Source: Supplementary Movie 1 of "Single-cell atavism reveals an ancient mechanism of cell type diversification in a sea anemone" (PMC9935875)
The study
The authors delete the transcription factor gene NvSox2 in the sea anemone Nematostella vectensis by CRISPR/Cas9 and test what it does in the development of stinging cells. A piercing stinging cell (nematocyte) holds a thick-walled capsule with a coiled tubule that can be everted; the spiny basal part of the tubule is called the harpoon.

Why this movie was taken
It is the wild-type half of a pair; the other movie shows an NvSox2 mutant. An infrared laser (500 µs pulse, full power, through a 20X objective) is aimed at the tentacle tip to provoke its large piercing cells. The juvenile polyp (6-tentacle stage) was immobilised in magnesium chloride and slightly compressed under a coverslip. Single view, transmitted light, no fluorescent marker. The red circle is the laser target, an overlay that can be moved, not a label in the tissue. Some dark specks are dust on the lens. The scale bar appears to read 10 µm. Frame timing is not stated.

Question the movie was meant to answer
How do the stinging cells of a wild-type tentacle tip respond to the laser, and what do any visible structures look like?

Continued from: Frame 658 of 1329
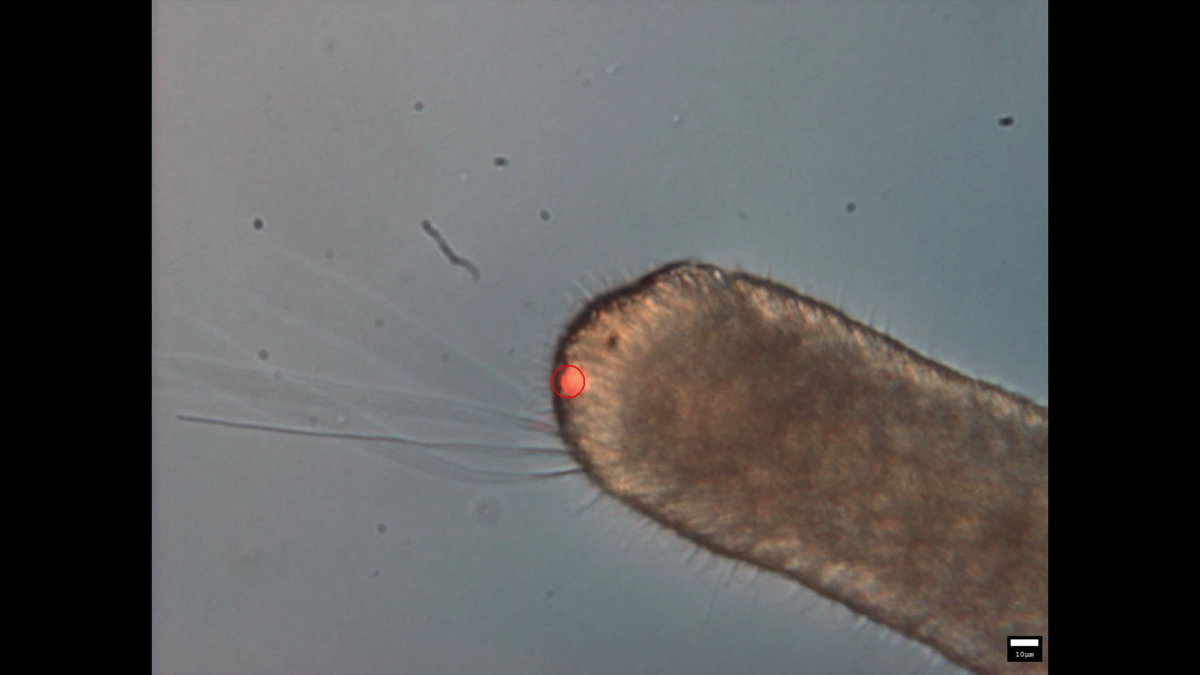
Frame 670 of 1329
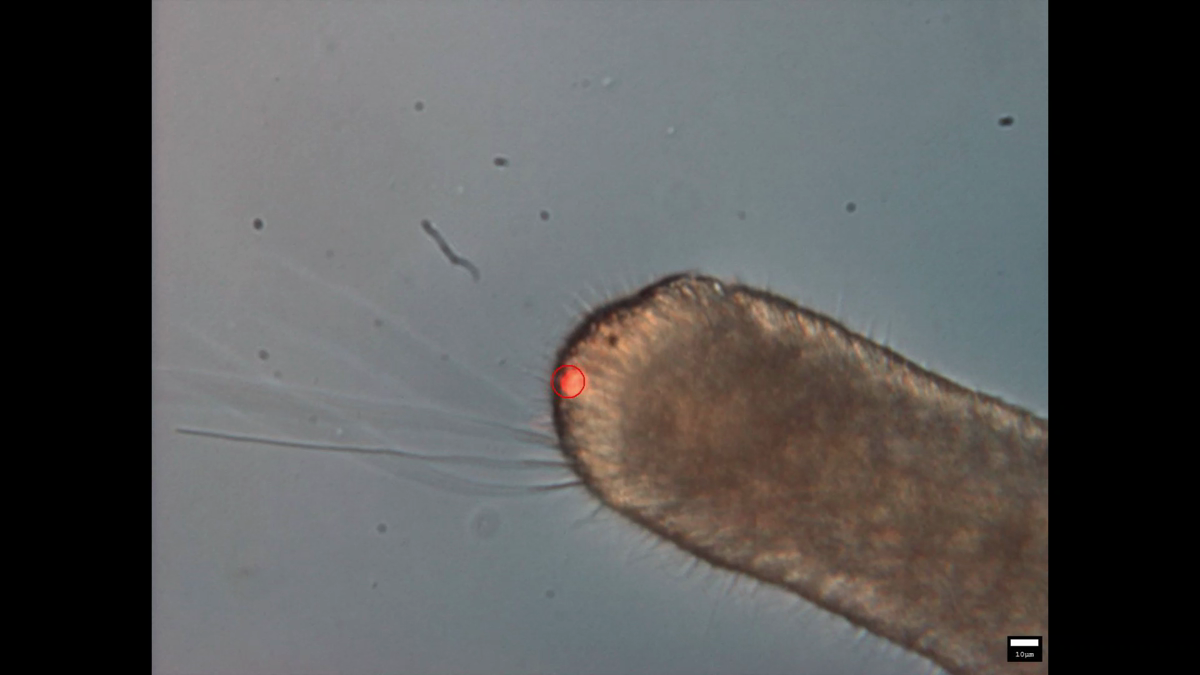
The stinging cells remain quiet: no new capsule fires, and the spent ones keep their tubules rooted in the ectoderm. The tentacle tip, the middle tubule's root and free end, and small particles in the water all shift sideways together by about 4 µm, with the proximal tentacle moving as far. That continues the previous movement and again fits repositioning of the preparation, not muscle bending or water dragging flexible threads.

The target now lies over outer ectoderm about 30 µm from the middle tubule's root, so it probes cells still farther from those that fired. Their intact-looking surface and lack of new threads show only that no discharge has occurred, because no pulse can be identified.

The middle tubule keeps its length of about 140 µm, so its eversion still appears finished. A dark spot over the ectoderm stays put while the tissue slides beneath it, so it is dust, not a damaged cell or pigment.

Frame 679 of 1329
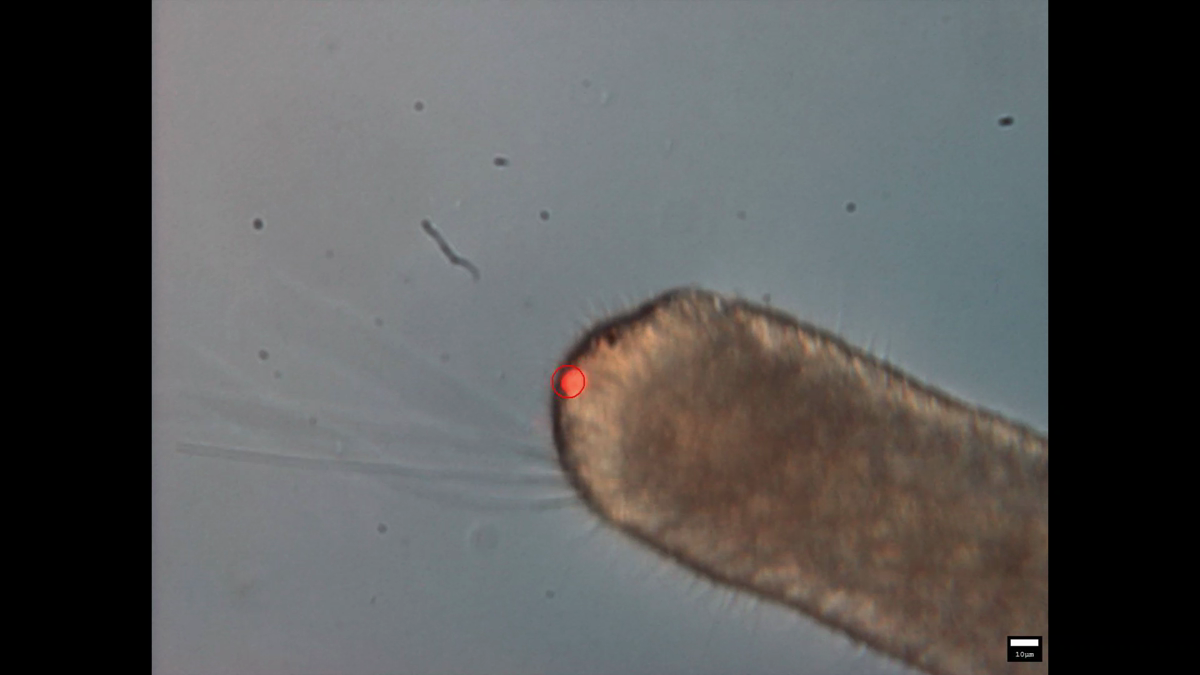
The stinging cells remain quiet over these nine frames. No new tubule leaves the ectoderm, and the spent cells keep theirs rooted at the same surface sites. The tentacle tip, its proximal part, the middle tubule's root and free end, and the particles in the water all move sideways together by about 6 µm, faster toward the end. That continues the repositioning of the preparation and gives no sign of muscle bending, nor of the flexible threads lagging behind their anchors.

The middle tubule still spans about 140 µm. It looks doubled and pale at frame 679, but tissue detail is smeared along the direction of travel while the lens dust stays sharp, so this is motion blur rather than a second thread or a swollen shaft.

The target now covers outer ectoderm about 35 µm from that tubule's root, among cells with no visible discharge. Whether they hold mature, dischargeable capsules remains untested, since no pulse can be identified.

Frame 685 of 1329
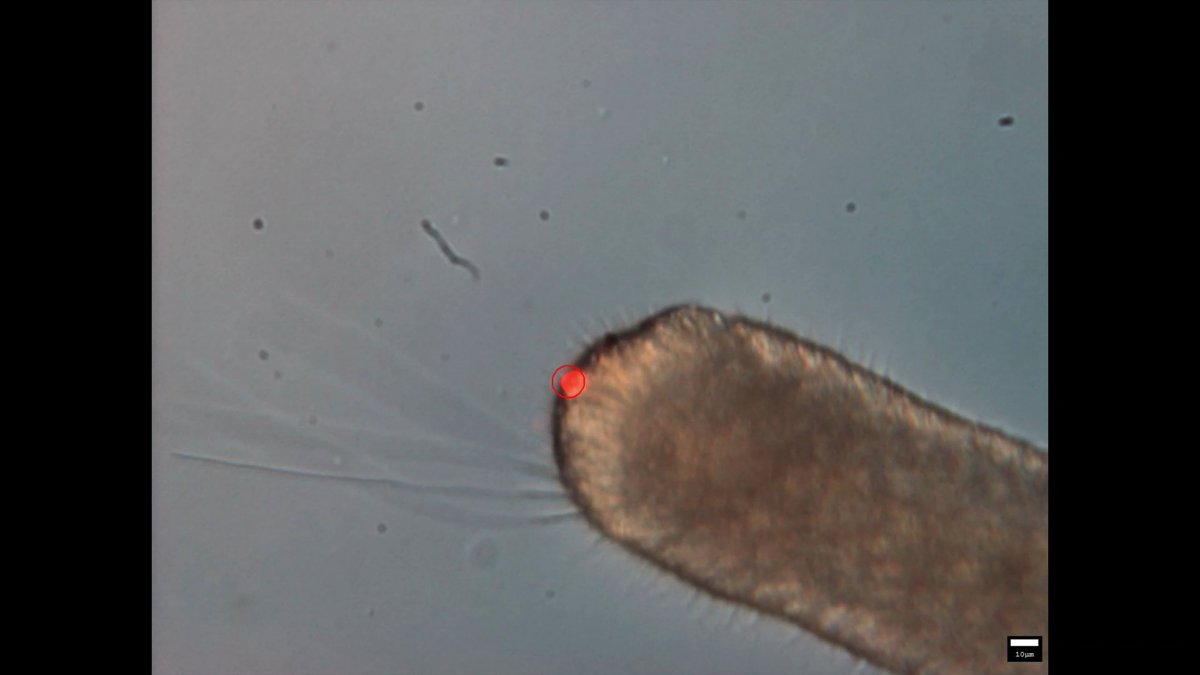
The stinging cells remain quiet: no new tubule leaves the ectoderm, and the spent cells keep theirs rooted at the same sites. The tentacle tip, its proximal part and particles in the water move sideways together by about 5 µm, fast at first and then more slowly. Repositioning of the preparation, now settling, still explains this better than muscle bending.

The middle tubule becomes a single, sharp thread as the motion slows, confirming that its doubling was blur. Its root travels with the epithelium, while its free end moves only about 2 µm, so the thread tilts slightly. This probably reflects a flexible everted shaft held at its base, although blur makes its starting position uncertain. Its length stays near 140 µm, giving no sign of renewed eversion.

The target now overlies outer ectoderm about 40 µm from that root. The cells there show no discharge or clear damage, but no pulse can be identified.

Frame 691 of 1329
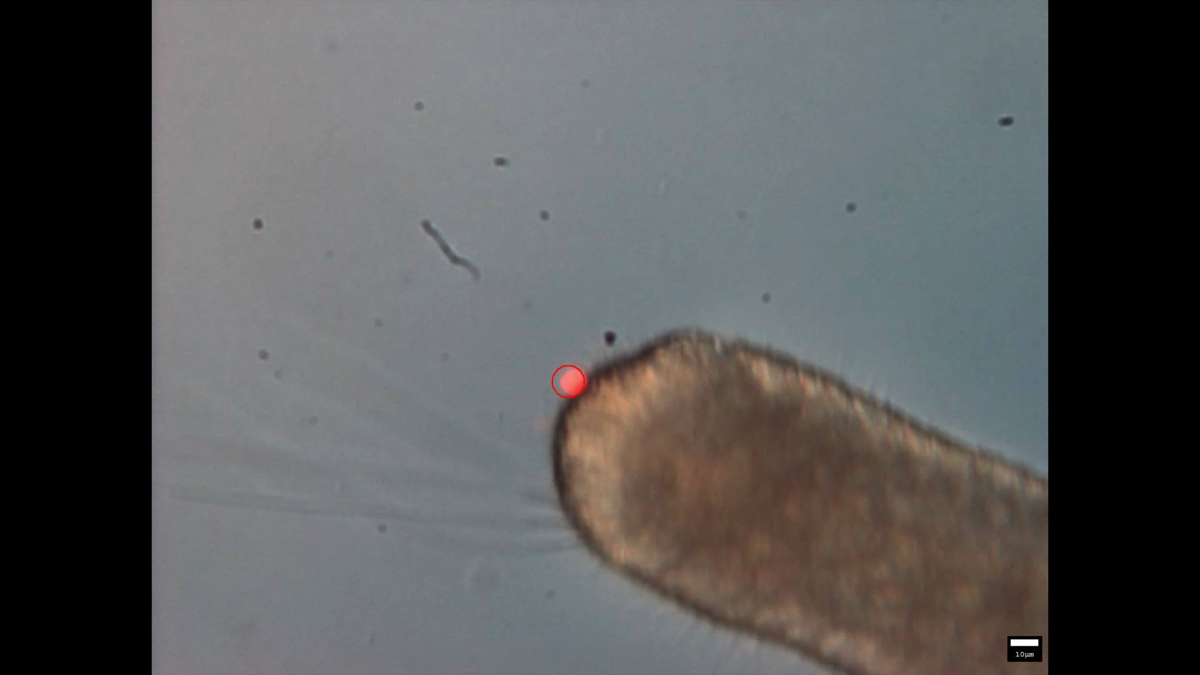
The stinging cells show no new discharge, and the spent ones keep their tubules rooted in the ectoderm. The tentacle tip, proximal tentacle and a particle in the water all travel sideways together by about 8 µm at a steady rate. The preparation is therefore still being moved, with no sign of muscle bending.

The middle tubule's free end moves farther, about 15 µm, making up the lag seen just before and reducing the thread's tilt. That fits a flexible everted shaft delayed by drag, though motion blur makes its end less certain. The length remains near 140 µm, so renewed eversion is not indicated. The paler threads and surface hairs are also blurred rather than retracted.

The target now straddles the ectodermal surface and the water, about 50 µm from that root. Nearby cells have still not visibly fired, but this does not show they are unable to, since no pulse can be identified.

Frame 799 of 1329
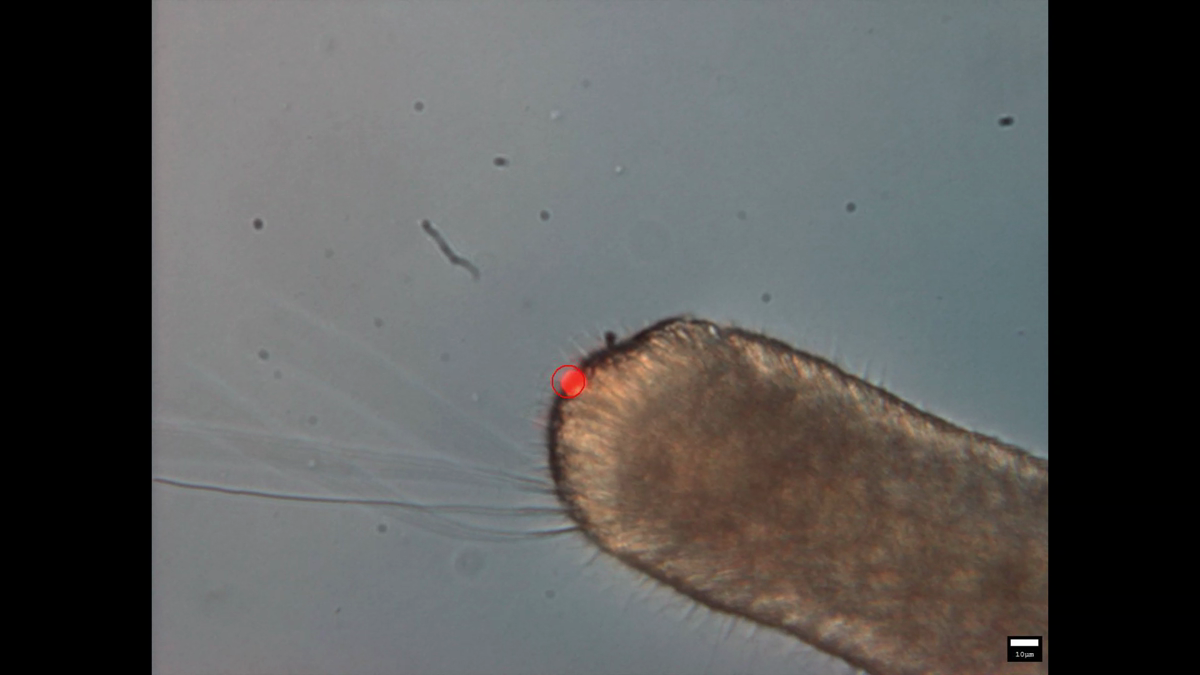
The stinging cells show no new discharge, and the spent ones keep their tubules rooted in the ectoderm. The tentacle slides on about 4 µm farther in the same direction by frame 697, rests until about frame 745, then comes back about 8 µm. The proximal tentacle moves as far as the tip, so the preparation is probably being repositioned rather than bending by muscle.

The middle tubule's free end stays behind during the first slide, then catches up by about 5 µm while the tip is already still. That supports a flexible everted shaft slowed by drag and held at its base, although local water flow could contribute. Its visible length is now about 145–150 µm, but its end lies so near the field edge that small further eversion cannot be judged.

The target returns to the ectodermal surface, still nearly 50 µm from that root. With motion blur gone, hair-like processes stand intact beside it and the radial streaks sharpen. These cells look undisturbed, but no pulse can be identified, and harpoon spines remain unresolved.

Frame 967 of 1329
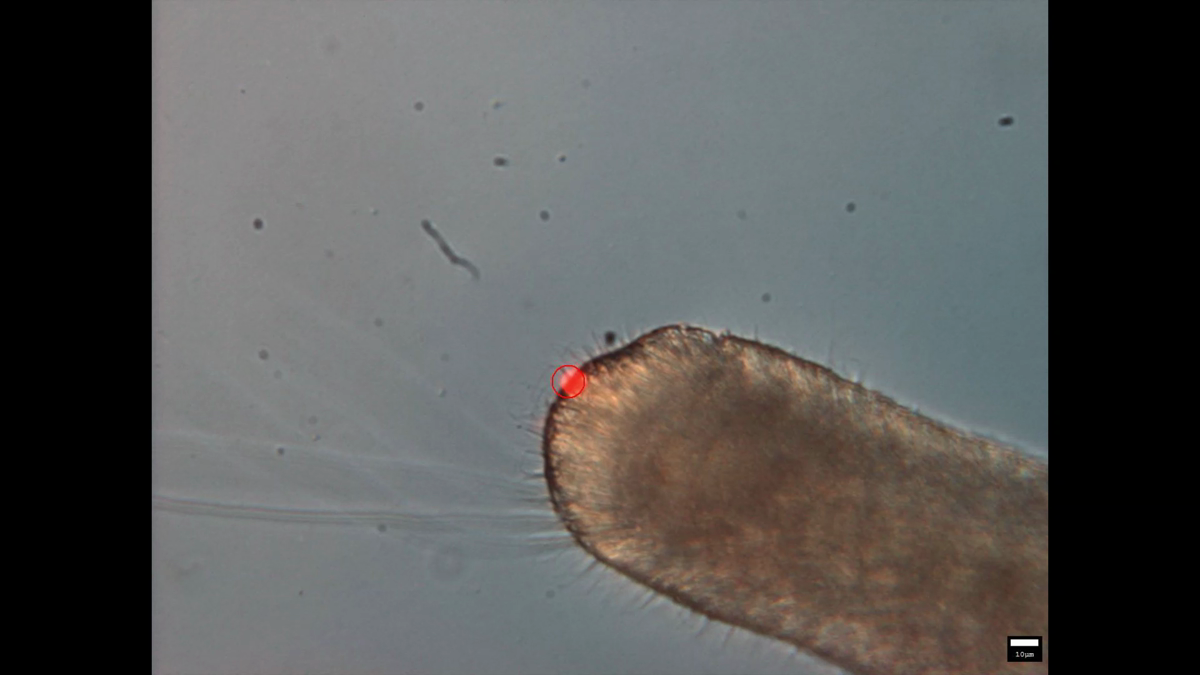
The stinging cells still do not fire again, and the spent ones keep their everted tubules rooted in the ectoderm. Between about frames 855 and 883 the tubules turn pale and the middle one looks doubled, while the surface hairs, epithelial edge and radial streaks become crisper. This is a focus change rather than swelling, splitting or breakdown of the shafts. It implies that the discharged tubules lie at a different depth from the ectoderm now in focus beside the target. Their dark bases fade together with the rest of the shafts, as defocus would cause, so this does not count against harpoons.

The middle tubule's outer part swings about 9 µm sideways while the tip moves only about 3 µm that way, as a flexible tether in slow flow would. Its end is no longer visible, so its length cannot be checked.

Short, fine processes now stand out around the tip. They are probably cilia or sensory hairs brought into focus, not fresh tubules. The cells at the target look undamaged, but no pulse can be identified.

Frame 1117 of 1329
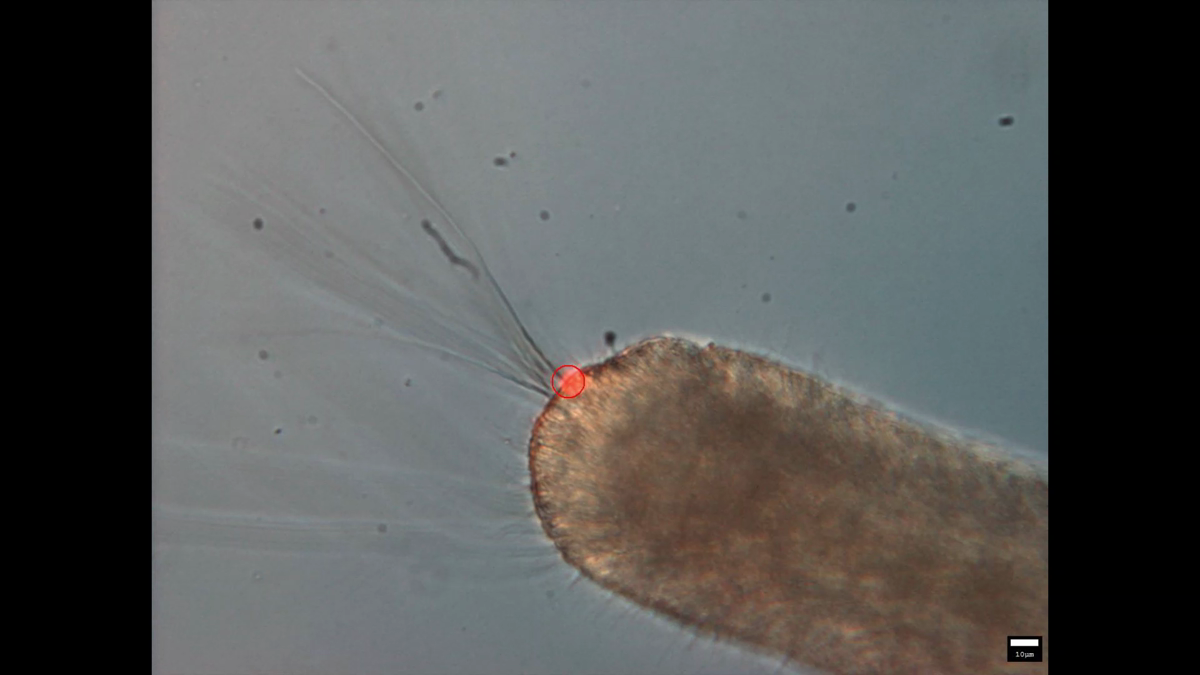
Several stinging cells at the target have now discharged in a second local burst, so this ectoderm, untested in my earlier notes, did hold mature, pressurised capsules. No new tubule is visible at frame 994. Faint tips appear at frame 997, and the longest then reach about 45 µm by frame 1000, 100 µm by 1006 and 130 µm by 1018. A laser pulse probably ruptured or triggered a small group together. The older tubules remain rooted nearly 50 µm away and the ectoderm between stays quiet, which fits direct local damage rather than a signal spreading between cells.

The elongation slows steadily, and the leading group levels off at about 135–145 µm with its ends still inside the field. Eversion there is probably complete, as driving pressure falls and less inverted tubule remains. One curved thread becomes traceable past 100 µm only between about frames 1066 and 1117; it may evert late, or the focus change of that period may reveal it.

The shaft in sharpest focus at frame 1117 is about twice as dark over its first 20 µm, with the same abrupt end as in the first burst. That again suggests a harpoon, with spines unresolved. The tip drifts outward about 7 µm without evident recoil.

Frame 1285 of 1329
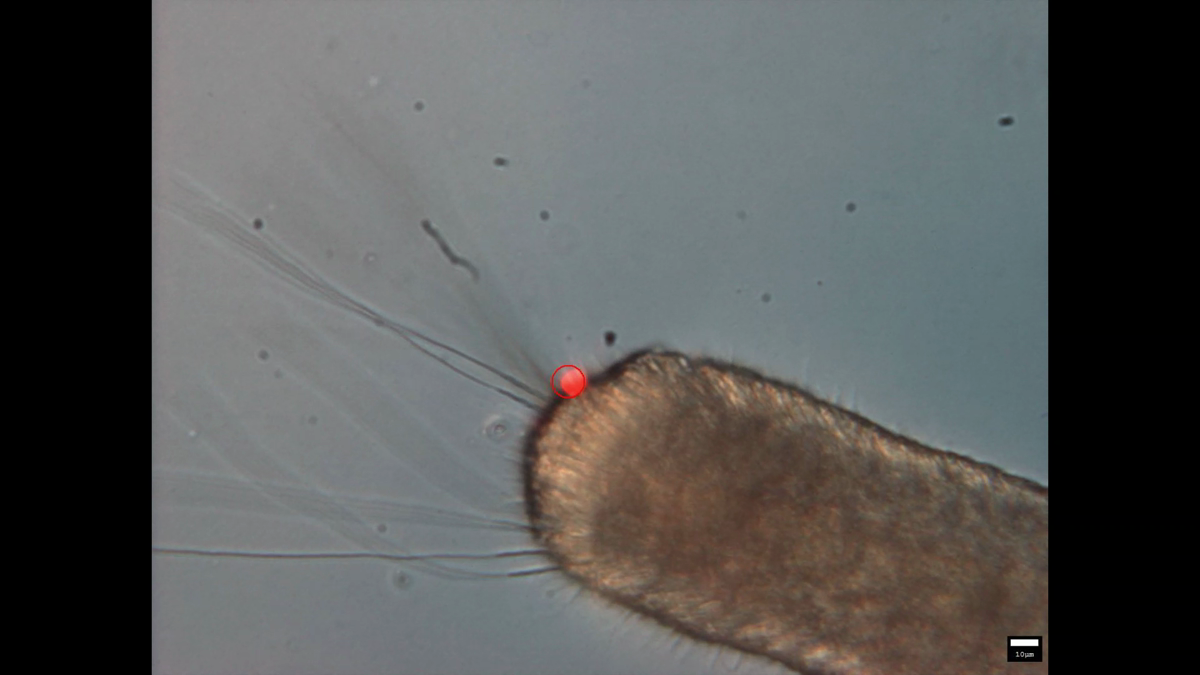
The stinging cells show no third burst; both groups stay spent, with their everted tubules still rooted at two separate patches of ectoderm. This persistence fits irreversible eversion: from other work, these are single-use weapons (PMC10617991), and no mechanism draws the everted thread back into its capsule.

The second burst fans out in depth. As focus shifts gradually, the shaft I followed before blurs, while neighbouring tubules sharpen and can be traced about 150 µm toward the field edge. They were already present as pale threads, so their clearer outline is not evidence of further eversion. Several cells therefore fired there, each probably with its own tubule.

The older tubules also sharpen, one running at least 140 µm. The lowest and its neighbour are again about twice as dark over their first 20 µm or so, ending abruptly. One newly focused second-burst shaft shows the same step at about 20 µm, while its neighbour changes more gradually. A repeated, fixed-length base in both bursts favours real harpoons over a focus effect, although spines remain unresolved.

The tip drifts about 6–7 µm, leaving the target partly over water.

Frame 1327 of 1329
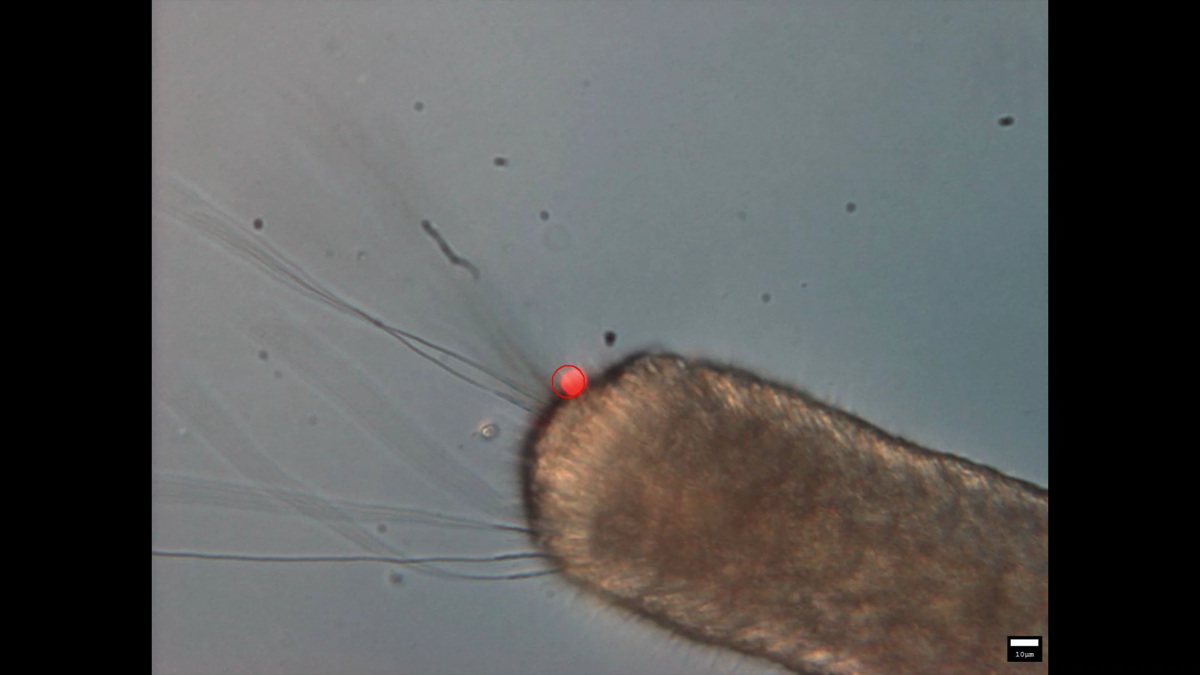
The stinging cells do not fire again, so the record ends with two spent groups, their everted tubules still rooted in separate patches of ectoderm. The tip is almost still, moving only about 1 µm, while a nearby particle drifts roughly 4 µm away through the water. The tubules hardly follow it, as expected of shafts held at their bases, and there is no sign of retraction or further lengthening.

Three first-burst tubules still show a distinctly darker base that ends abruptly, at about 20 µm where it can be measured, even though focus has changed slightly. This supports a harpoon region followed by thinner tubule.

Overall, this wild-type tip responded with two local bursts of long tubules, about 135–150 µm, while the ectoderm between them stayed quiet. That shows mature, pressurised capsules in both patches and probably direct laser damage rather than spreading excitation. The tubules fit large piercing nematocytes: the stepped base is not expected of spirocytes, whose tubules are spineless (PMC3145756). Spines and capsules remain unresolved, so the harpoon is inferred, not seen.

